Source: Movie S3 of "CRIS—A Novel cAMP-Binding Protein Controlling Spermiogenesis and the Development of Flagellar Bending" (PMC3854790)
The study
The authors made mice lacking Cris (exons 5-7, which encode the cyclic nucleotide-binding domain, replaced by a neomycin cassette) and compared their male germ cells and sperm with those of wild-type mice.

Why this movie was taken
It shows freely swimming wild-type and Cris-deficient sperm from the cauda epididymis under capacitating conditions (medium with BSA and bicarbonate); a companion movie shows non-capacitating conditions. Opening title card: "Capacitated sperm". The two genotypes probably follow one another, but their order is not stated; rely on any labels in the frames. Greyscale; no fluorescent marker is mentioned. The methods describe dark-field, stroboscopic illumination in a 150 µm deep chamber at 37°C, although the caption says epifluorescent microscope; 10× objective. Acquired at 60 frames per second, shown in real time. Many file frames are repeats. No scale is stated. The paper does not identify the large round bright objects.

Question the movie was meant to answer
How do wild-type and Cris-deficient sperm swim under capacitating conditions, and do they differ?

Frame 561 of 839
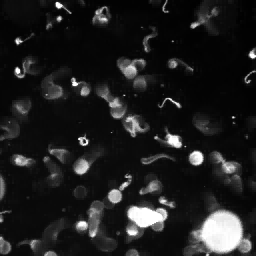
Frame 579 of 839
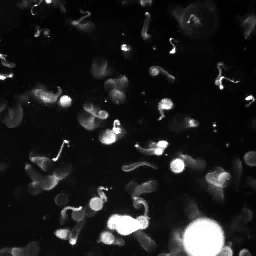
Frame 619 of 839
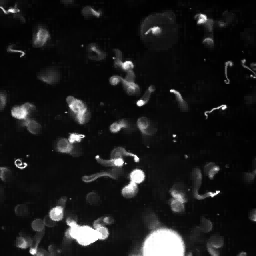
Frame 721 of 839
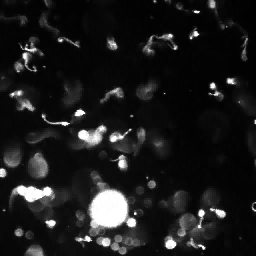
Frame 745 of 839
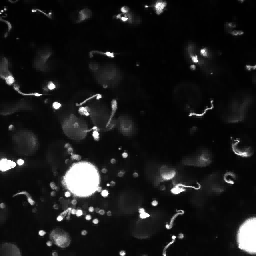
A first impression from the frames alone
CRIS-deficient flagella close into a loop, hold it, then reopen, as if the beat pauses at the end of one stroke. Seen: single sperm go from extended to ring or hairpin and back. Some rings last ten or more file frames (about 589-623, 817-835), while others open quickly. Inference: the fault may lie in ending the bend (delayed dynein switching), not in making it or in the return stroke. Known from other systems: raised calcium can hold a flagellum in a strongly bent state. The dwell varies within one cell, so this is not simply a slower beat. A wild-type sperm also held a hook before tightening into a loop (between 365 and 457), so the genotype difference may be in how often or how long it happens.

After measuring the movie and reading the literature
Cris-deficient sperm curl more; one clearly paused
Sperm lacking CRIS were found curled into tight hooks or rings more often than normal sperm, which fits the excess bending the paper reports, but only one cell clearly held a ring and then reopened it, and two other long-held curls were cells that never moved.

The proposed test, a comparison of dwell times between genotypes, could not be made: wild type gave only 13 curled runs, some of them discs. The claim that the beat pauses at the end of one stroke because CRIS is missing is therefore untested, and the one available cell gives mixed evidence.

Of three mutant cells traced in Movie S3, one clearly held a ring and reopened. It appears to rest on a large disc. It held a C, opened, then held a ring that slowly tightened over about 36 file frames, while the stage was still. Its frame-to-frame similarity matched that of an immobile ring. But it was just as still afterwards in a compact, non-ring shape, which fits general stop-start motion better than a pause at one particular stroke. The second, a cell at the left margin, looped at 609-623 and extended by 625, changing shape throughout; before that it was beating, so the stated hold from 589 is wrong. The third is a hook that never moved from 735 to 839. A curled cell in Movie S2 was likewise static.

Curled shapes are commoner in the mutant recordings: 52 of 378 detections against about 16 of 527 in capacitated wild type, and 64 of 390 against 2 of 460 without capacitation. If the static cell in S2 is removed in the worst case, the mutant figure is still about 9%. These are repeated detections in one recording per condition, not independent cells or animals. Most curled mutant runs lasted a single sampled frame (38 of 43 and 30 of 38). A looser detector showed some overlap between genotypes, though discs contaminated it.

One tethered mutant cell (Movie S5) bent further than one wild-type cell (S4) but reversed about every five frames without a plateau. This weighs against a constant pause. It is a weak test: one cell each, midpiece only, and the mutant cell did not form rings before the flash.

The paper already gives the main account: mutant sperm stay in anti-hook bending, more so when capacitated, and lowering calcium reduces the asymmetry (Figures 5 and 6). It likens them to 'curlicue' t-haplotype sperm. That free-swimming rings are this same bend is inference, because the head hook is not resolved here.

A bent arrest from failed switching is known in calaxin-inhibited Ciona sperm, and extreme curvature occurs in normal hyperactivated mouse sperm. What is left as new is one mutant cell with a reversible hold. Adhesion, declining health, out-of-plane beating and faulty switching all remain possible.

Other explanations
1. Intermittent failure to end the bend (delayed dynein switching) as a Cris-linked trait, about 10%. For: 1 cell with two holds of unequal length. Against: that cell also stalls in a non-ring shape, which suggests general stop-start motion; regular reversal in 1 of 1 tethered KO cell; 38 of 43 and 30 of 38 KO curled runs last one sampled frame. No wild-type dwell distribution exists to compare.
2. Dead, stuck or slowed cells account for the long holds, about 15% as the main account of the curled excess and more likely than that for the long holds alone. For: two immobile curled cells; the holding cell appears to sit on a disc and also stalls uncurled. Against: coiled shapes stay commoner in KO after the S3 static ring is excluded, and after a worst-case correction in S2.
3. Projection or defocus. For: discs and blurred cells mimic rings; 150 µm chamber. Against: many sharp thin rings with dark interiors. Whether the holding cell beat out of view is untested.
4. Sampling of alternate frames. Cannot be excluded for short events; unlikely for the slowly tightening 36-frame ring.
5. Raised resting calcium: the paper measured no difference in non-capacitated sperm.

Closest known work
Nearest: PMC3854790 (source, opened): same mutant, strong calcium-dependent anti-hook bending, curlicue comparison. What is left as new is one mutant cell that held a ring and reopened it; a rough fraction of coiled detections is a re-measurement of the known phenotype.
PMC10061002 (opened, passages): in Ciona sperm at high calcium, the calaxin inhibitor repaglinide allows the first principal bend but blocks the reverse bend, leaving quiescence; similar in kind, but another species and a drug.
PMC4354980 (opened, passages): normal hyperactivated mouse sperm show extreme proximal curvature at about 3.7 Hz; tight bending is not mutant-specific.
PMC7861394 (opened, passages): cites abnormal flagellar curvature of t/t sperm; no held ring in the passages read.
PMC7136151 (abstract only): Kif9 mutants, asymmetric waveform and circular swimming.

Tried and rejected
Loose object detector: discs and blurred cells supplied many 'coils' and long runs, including four long runs in S2 wild type. Temporal spectra to calibrate time: dominated by drift and by the filter edge. First disc-cell correlation used a misplaced crop; redone in a check. First static-ring follow was off-centre; redone in a check. Wild-type overview and a disc-associated group gave no clean counterpart to the mutant hold, but the first reader's wild-type hook was not traced. S4's tethered cell touches the frame edge in about half the frames, so its whole-tail extent was not used. No calls remained for tracing the three other long mutant runs or for a blinded count.

